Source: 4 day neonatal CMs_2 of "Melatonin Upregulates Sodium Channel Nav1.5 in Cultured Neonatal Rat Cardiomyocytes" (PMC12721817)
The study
The authors culture ventricular cardiomyocytes from 1–3-day-old Wistar rats and ask whether melatonin (100 μM, 24 h) acts directly on these cells' sodium channels, using RT-PCR, western blotting and patch-clamp.

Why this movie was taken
It documents the primary culture, before any treatment; melatonin was added only after 6–7 days in culture. The file name gives day 4. Ventricles were digested with collagenase and the cells pre-plated for 1 h to remove fibroblasts, then plated; serum was lowered from 10 % to 3 % after 24 h. This is a single transmitted-light view with no fluorescent marker described; the pink-orange colour is not a reporter. There are no labels, clock or scale bar in the frames shown, and the frame interval and duration are not stated. The paper does not identify individual cells in this movie.

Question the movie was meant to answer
What do the cultured cells look like at day 4, how are they arranged, and what activity, if any, do they show?

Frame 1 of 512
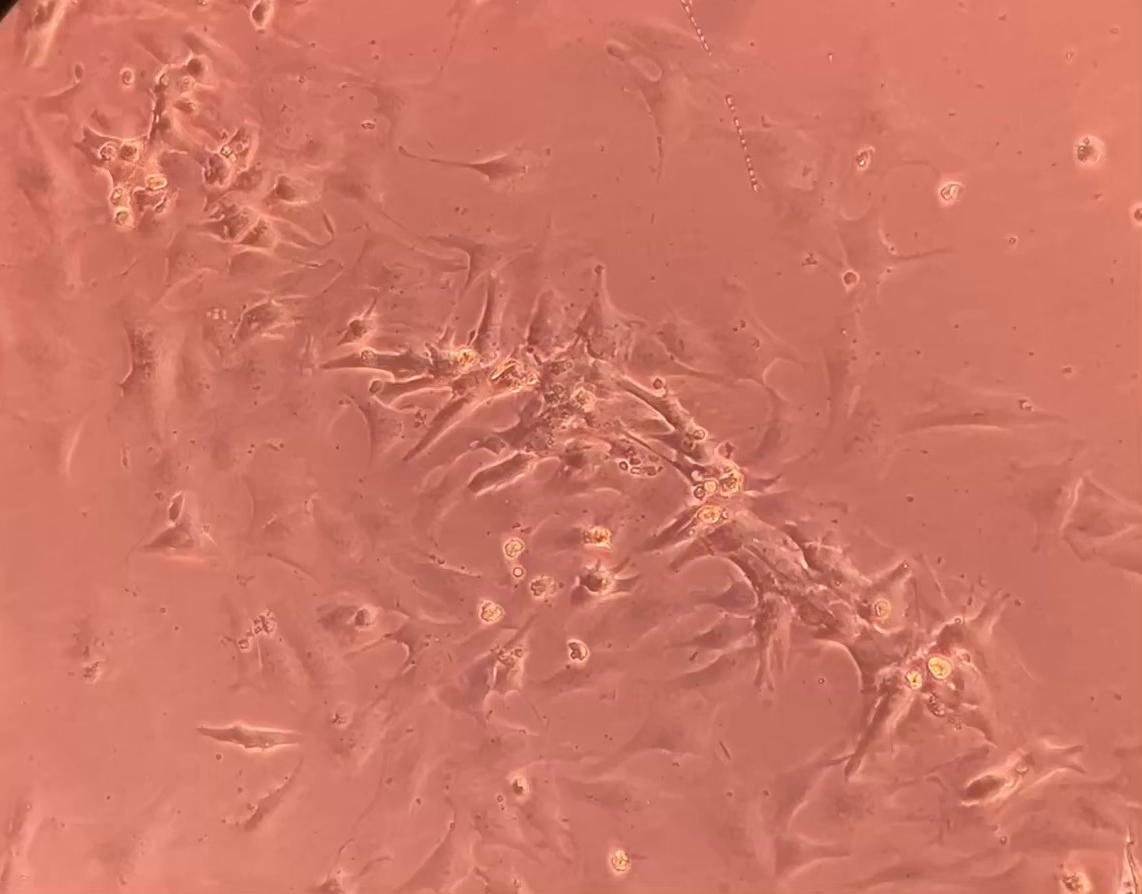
Four days after enzymatic dispersal, these neonatal rat ventricular cells have reattached and gathered into a partly connected network rather than a continuous sheet. Thick, granular, elongated cells, probably cardiomyocytes, crowd into a branching cord across the middle of the culture and a smaller cluster beside it, sending tapered processes onto the dish. Around them lie thin, widely spread cells with faint edges, probably fibroblasts that escaped pre-plating, although flattened myocytes can look similar without a marker. Rounded, refractile cells on and beside the cord are probably dead or poorly attached, a common residue of digestion.

In such cultures, myocytes often beat spontaneously: a drifting membrane potential reaches threshold, sodium channels drive the fast upstroke, L-type calcium entry releases calcium from the sarcoplasmic reticulum, and myofibrils shorten. Gap junctions pass the impulse between touching cells, so a cord like this could contract as one unit, while cells separated by bare gaps might keep their own rhythm or stay quiet.

The study later asks whether melatonin alters those sodium channels; here the cells are untreated. One still frame shows contact, not coupling or beating. Rhythmic shortening along the cord, pulling on its neighbours, would be the evidence of contractile activity.

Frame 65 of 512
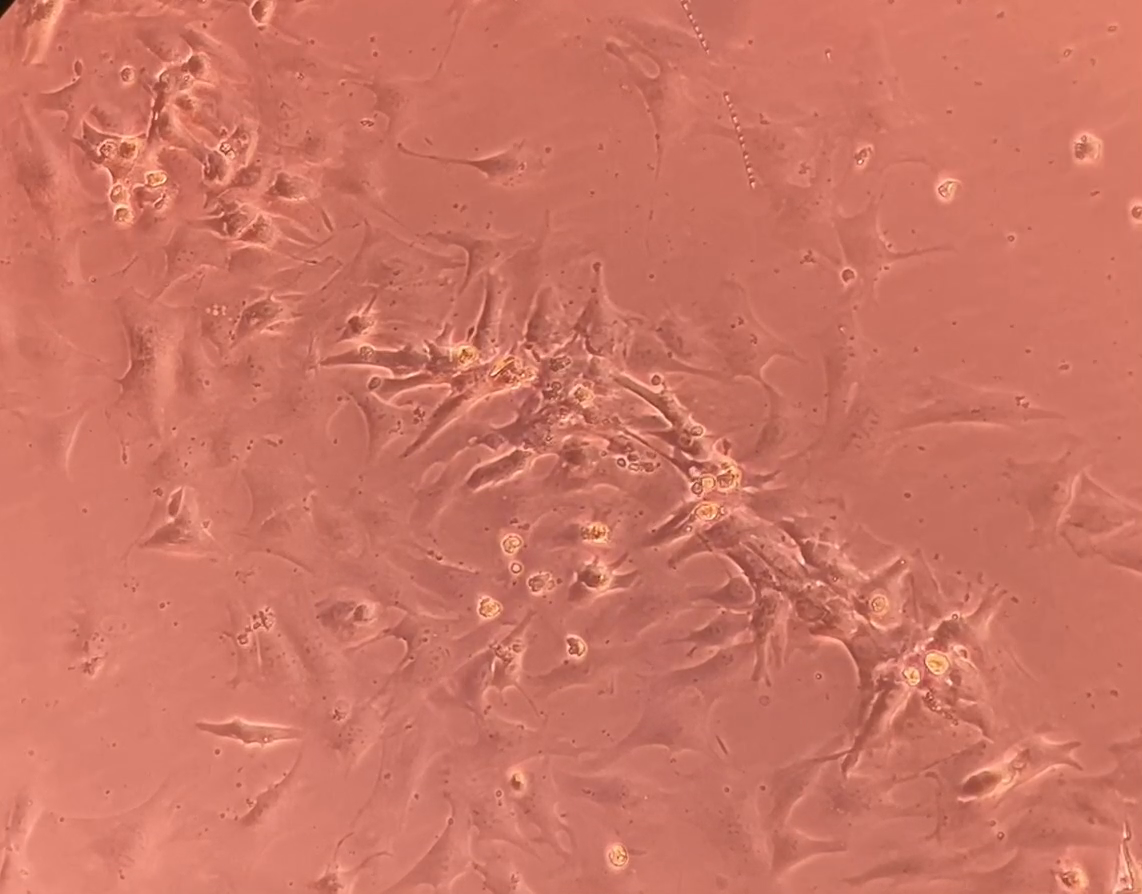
The smaller cluster beside the cord is beating, while the cord itself stays at rest. As the interval opens, the cluster's granular cells are lengthening again, finishing by about frame 10, so a contraction had begun before the recording. At about frame 56 they shorten together: cells at the cluster's two ends are drawn inward by a few per cent of a cell's length within some 6 frames, and they are still shortened at frame 65. The pattern of movement is local to these cells; isolated rounded cells and the cord share only a slow common drift, which belongs to the view.

A near-simultaneous pull in separate cells fits an action potential passing between myocytes through gap junctions, with calcium release then shortening the myofibrils in each. A flattened cell lying apart from the cluster, toward the cord's near end, shifts about a frame later. That timing suggests it is a thin myocyte coupled to the group, although being tugged by a neighbour could do the same.

The cord keeps its contacts and shows no shortening, so this excitation either did not reach it or did not make it contract.

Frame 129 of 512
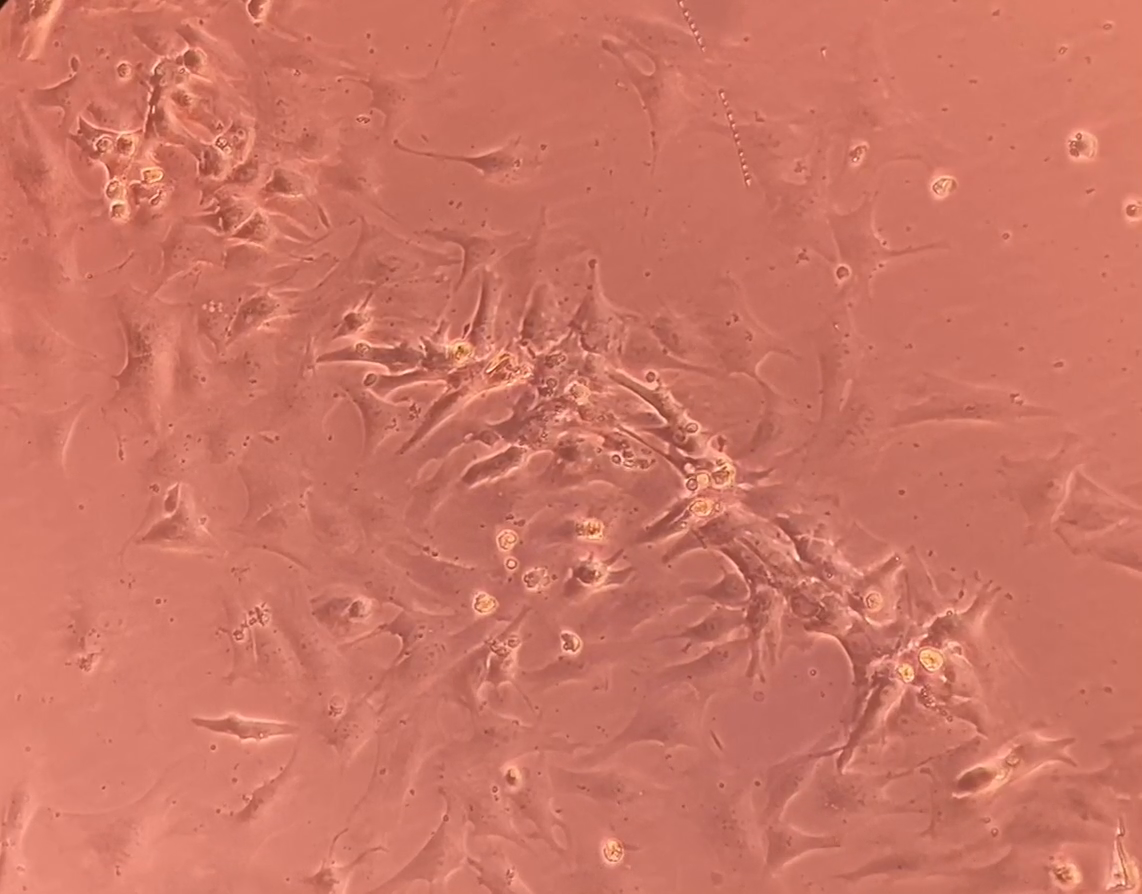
The cluster completes its beat and returns to rest, and the cord remains still throughout. The cluster's cells stay shortened until about frame 75, then lengthen, passing the halfway point near frame 86 and reaching their earlier arrangement by about frame 95. Shortening took some 6 frames and lengthening nearly twice as long, the asymmetry expected if calcium is released abruptly and then cleared more slowly by SERCA pumps and sodium–calcium exchange, with elastic recoil of cells and attachments restoring their length.

For the rest of the interval the cluster is in a mechanical pause. In such cells the membrane would be drifting slowly back toward threshold during such a pause, but nothing here reports voltage.

The cord, its tapered processes and the rounded cells attached to it move only with the slow drift of the whole view. A complete beat in one group with none in the other shows that, for this cycle at least, the two did not contract as one unit. The spread cells keep their edges and contacts, with no visible crawling or detachment.

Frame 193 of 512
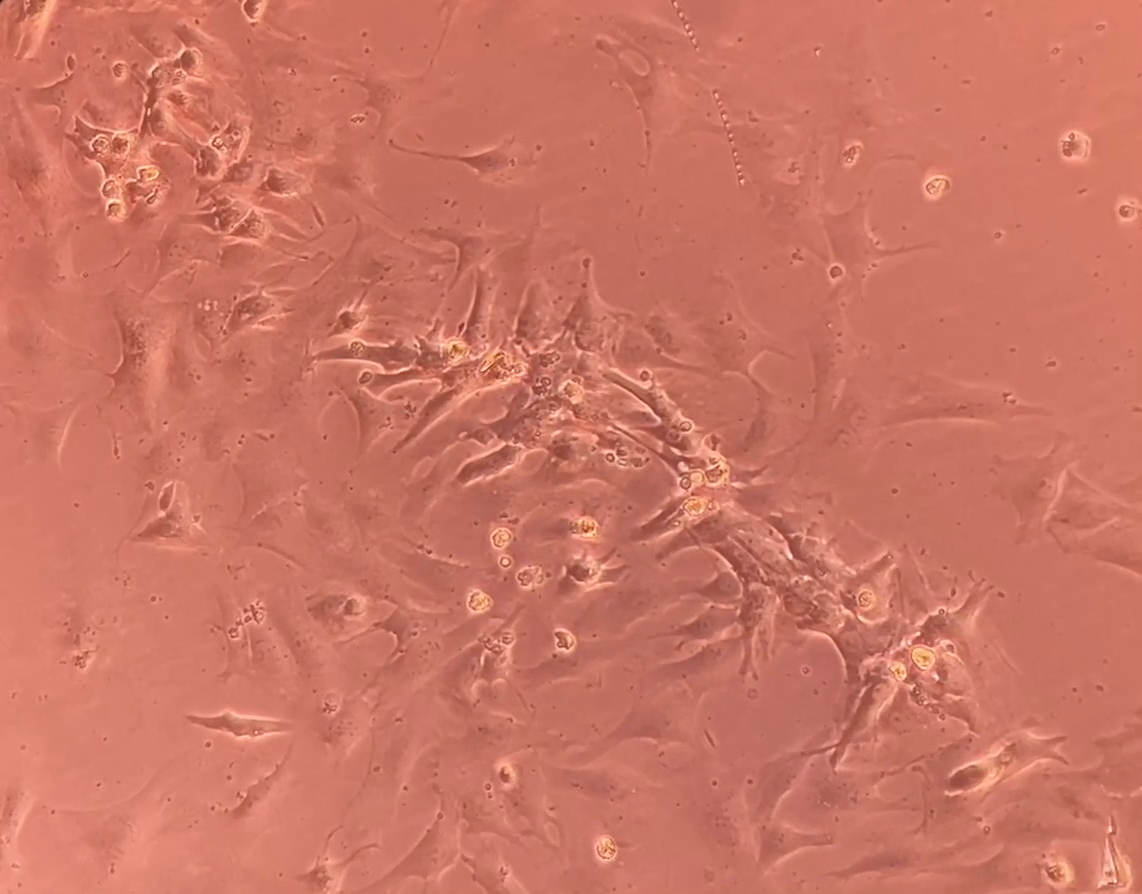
The cluster beats again while the cord still rests. After a long pause its granular cells shorten at about frame 179, 123 frames after the previous contraction began, and remain shortened at frame 193. The displacements repeat those of the earlier beat closely in direction, so the same cells are pulling on the same attachments. The flattened cell apart from the cluster follows about a frame later and a small triangular cell farther from it about two frames later, which suggests that excitation, or the pull itself, reaches beyond the compact group.

The cord does not shorten in this interval. Its rounded passengers, which would reveal movement beneath them, keep their spacing from one another and from the tapered processes.

A lack of beating need not mean a lack of force. The cord's edge keeps a smooth inward curve between its anchored ends, a shape that probably reflects steady actomyosin tension balanced by adhesion to the dish. Fibroblasts can generate such tension as well as myocytes. Whether the cord's cells are quiescent or simply between beats cannot be told from their stillness.

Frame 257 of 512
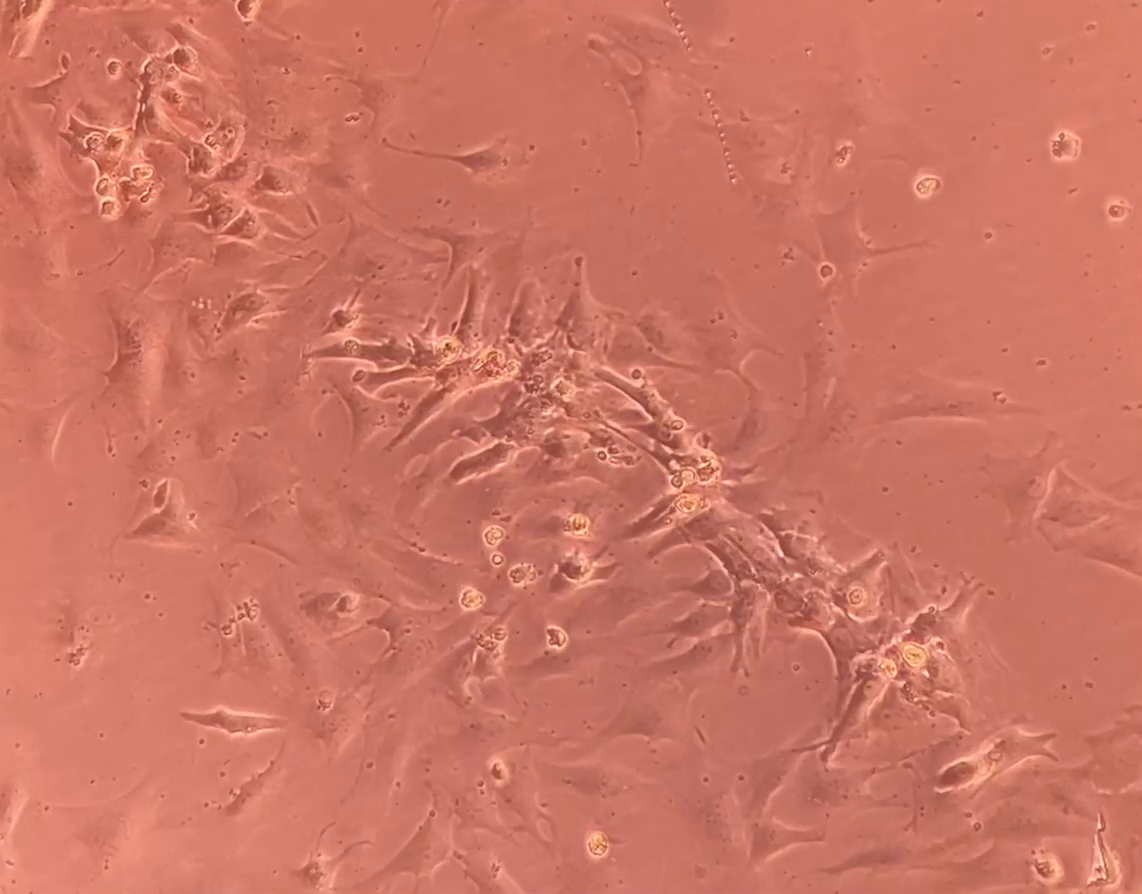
The cord now contracts as a single unit. At about frame 202 both of its ends, the thick middle, the neck and the processes beyond it begin to shorten together, all reaching the halfway point within a frame or two of one another. The near arm and the cells around the thick middle are drawn toward that middle, and the far processes are drawn toward a second knot at the cord's far end, by up to a few per cent of a cell's length. Shortening takes about 9 frames, holds until roughly frame 232, and reverses more slowly, with half the length recovered by frame 244 and nearly all by frame 257.

Such close timing along the whole strand is best explained by electrical conduction: sodium current drives each upstroke, gap junctions pass it on, and calcium release shortens the myofibrils almost at once everywhere. Contact along the cord is therefore probably functional coupling.

The cluster was still shortened when the cord started, some 24 frames behind it, and relaxed near frame 210. The cord may have been triggered across the spread cells between them, or it may keep its own rhythm; its still sister beat, when the cluster contracted alone, favours neither outright. An elongated cell pair beyond the cord's far end moves several frames after the cord, either coupled late or pulled.

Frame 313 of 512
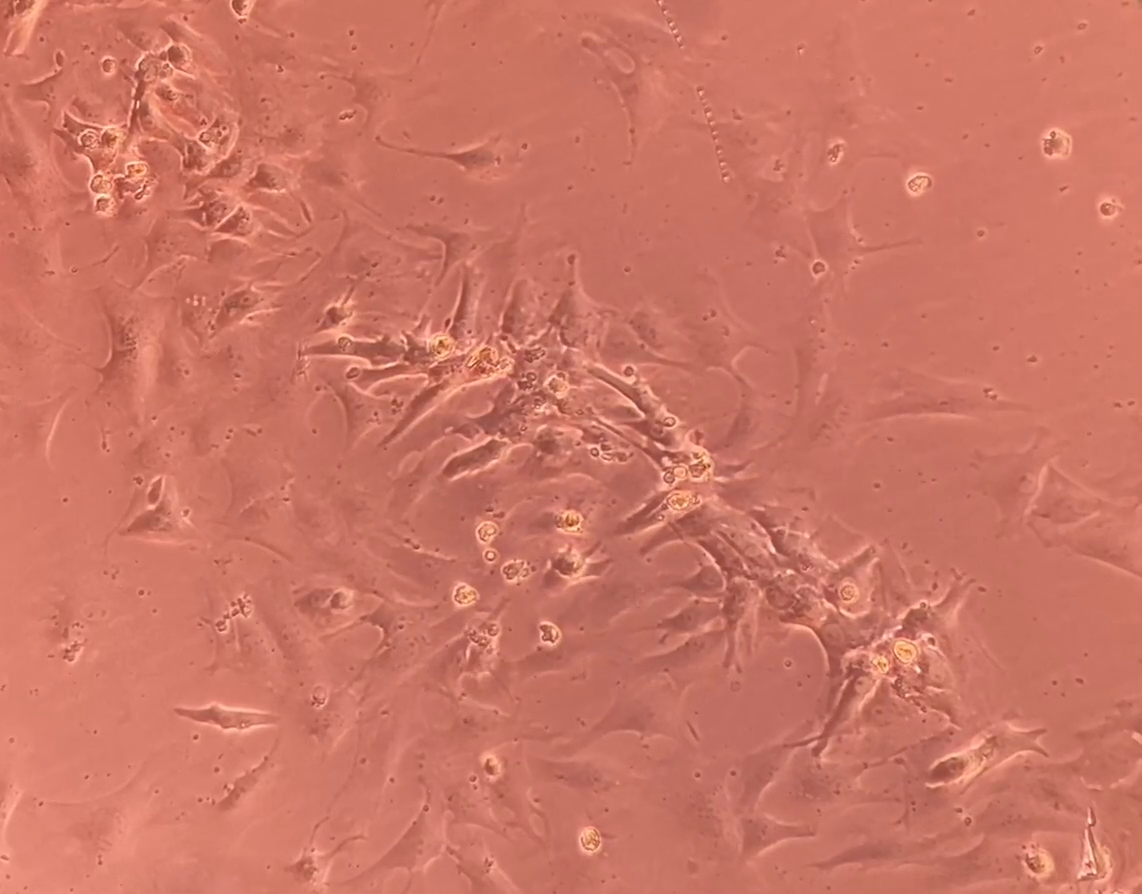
The culture is between beats. The cord finishes the last small part of its lengthening in the first few frames, and from then on its thick middle, neck, arms and processes hold their relaxed arrangement. The cluster stays relaxed throughout. The remaining movement is a slow common drift, shared with isolated rounded cells, so no contraction occurs in this interval.

This quiet phase has meaning in a beating culture. Ventricular myocytes hold a negative resting potential through inward-rectifier potassium current, which also lets sodium channels recover from inactivation; spontaneous firing then depends on a slow depolarising drift in at least some cells. Calcium stores refill meanwhile. These events are known from other work and are not visible here, but the simultaneous stillness of all parts of the cord is what a group with one shared rhythm should show.

The cord's refractile body and small round bodies return to their former relation to the neck after the contraction. They are passive riders on reversible shortening, and the cells have not migrated.

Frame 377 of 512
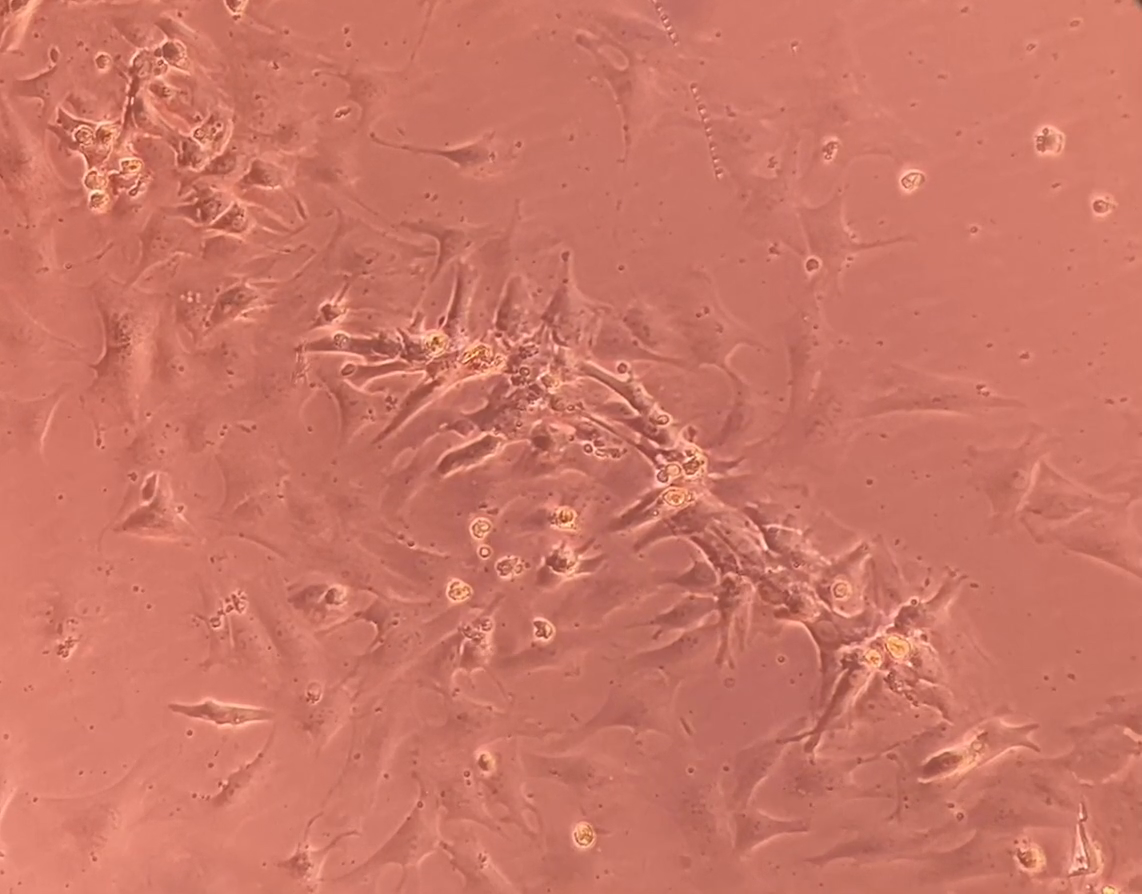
Both groups of myocytes beat in this interval, first the cluster and then the cord. The cluster shortens at about frame 322, and the flattened and triangular cells apart from it follow 1 to 3 frames later. The cord shortens at about frame 347, while the cluster is still contracted; the cluster has half-relaxed by about frame 353, and the cord is only beginning to ease at frame 377.

The cord again moves as one: near arm, thick middle, neck, far processes and far knot reach half-shortening within about a frame of one another, and the inward displacements closely repeat those of its earlier beat. Such reproducible geometry shows the same myofibrils pulling against the same attachments, and the near-simultaneous onset supports conduction through gap junctions along the strand.

The cord follows the cluster by about 26 frames, close to the earlier lag of 24. That suggests the cluster may trigger it, perhaps through the spread cells between them. In cultured networks, cardiac fibroblasts can link cardiomyocytes electrically, with a conduction delay at each fibroblast (PMC3123623). Two independent pacemakers with similar periods could look much the same over two beats.

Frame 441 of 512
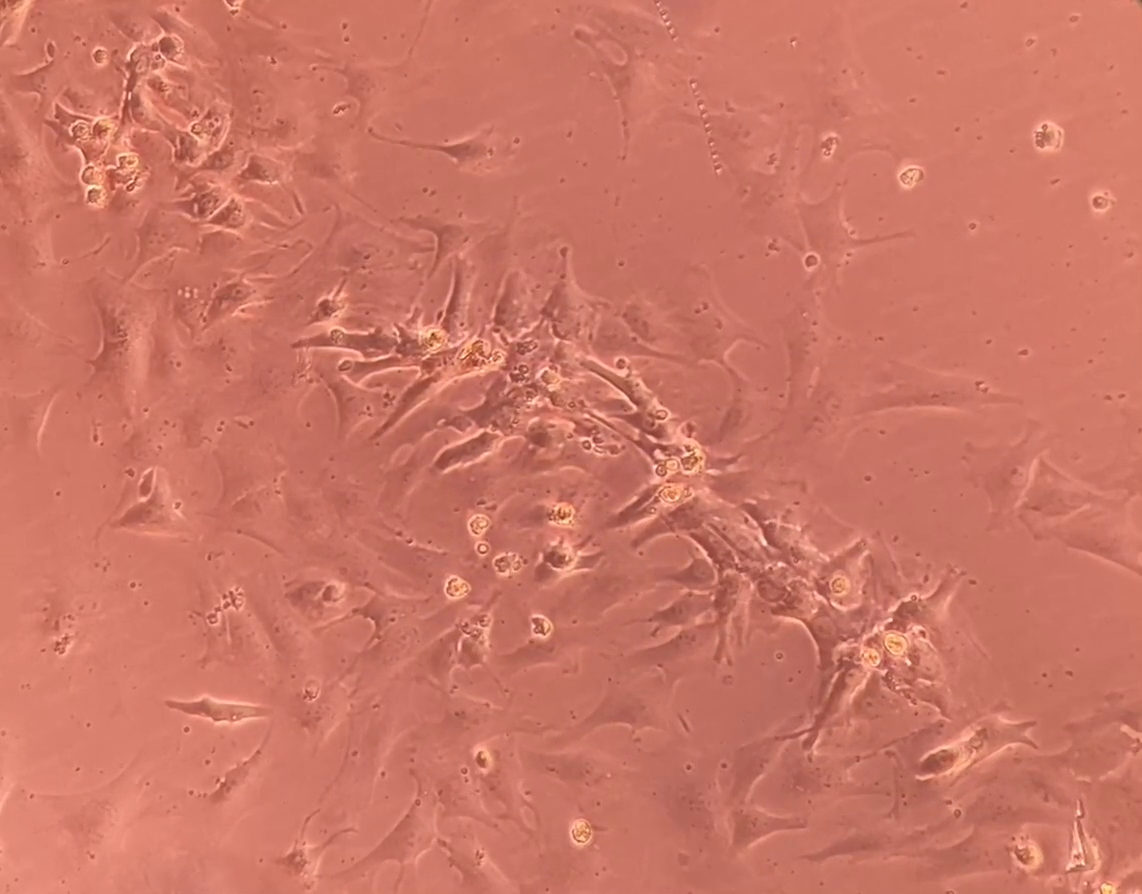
The cord relaxes as one and the whole culture then rests. From the shortened state at frame 377, the cells of the thick middle, both arms, the neck and the far knot lengthen together, halfway by about frame 391 and almost fully by frame 400 to 405. A refractile body on the thick middle moves back toward the neck as the cells beneath it lengthen, then keeps its place to frame 441. The cluster is already relaxed and stays so.

Lengthening is slower than shortening was, as expected when SERCA pumps and sodium–calcium exchange must clear calcium before the myofibrils release and the stretched attachments recoil. Each cord contraction lasts about 40 frames at half height, compared with about 30 in the cluster. Longer action potentials, slower calcium clearance or the cord's greater thickness and load could account for that; the movie cannot separate them.

The held arrangement at frame 441 is thus the relaxed state between beats. The thin spread cells keep their edges and do not crawl visibly.

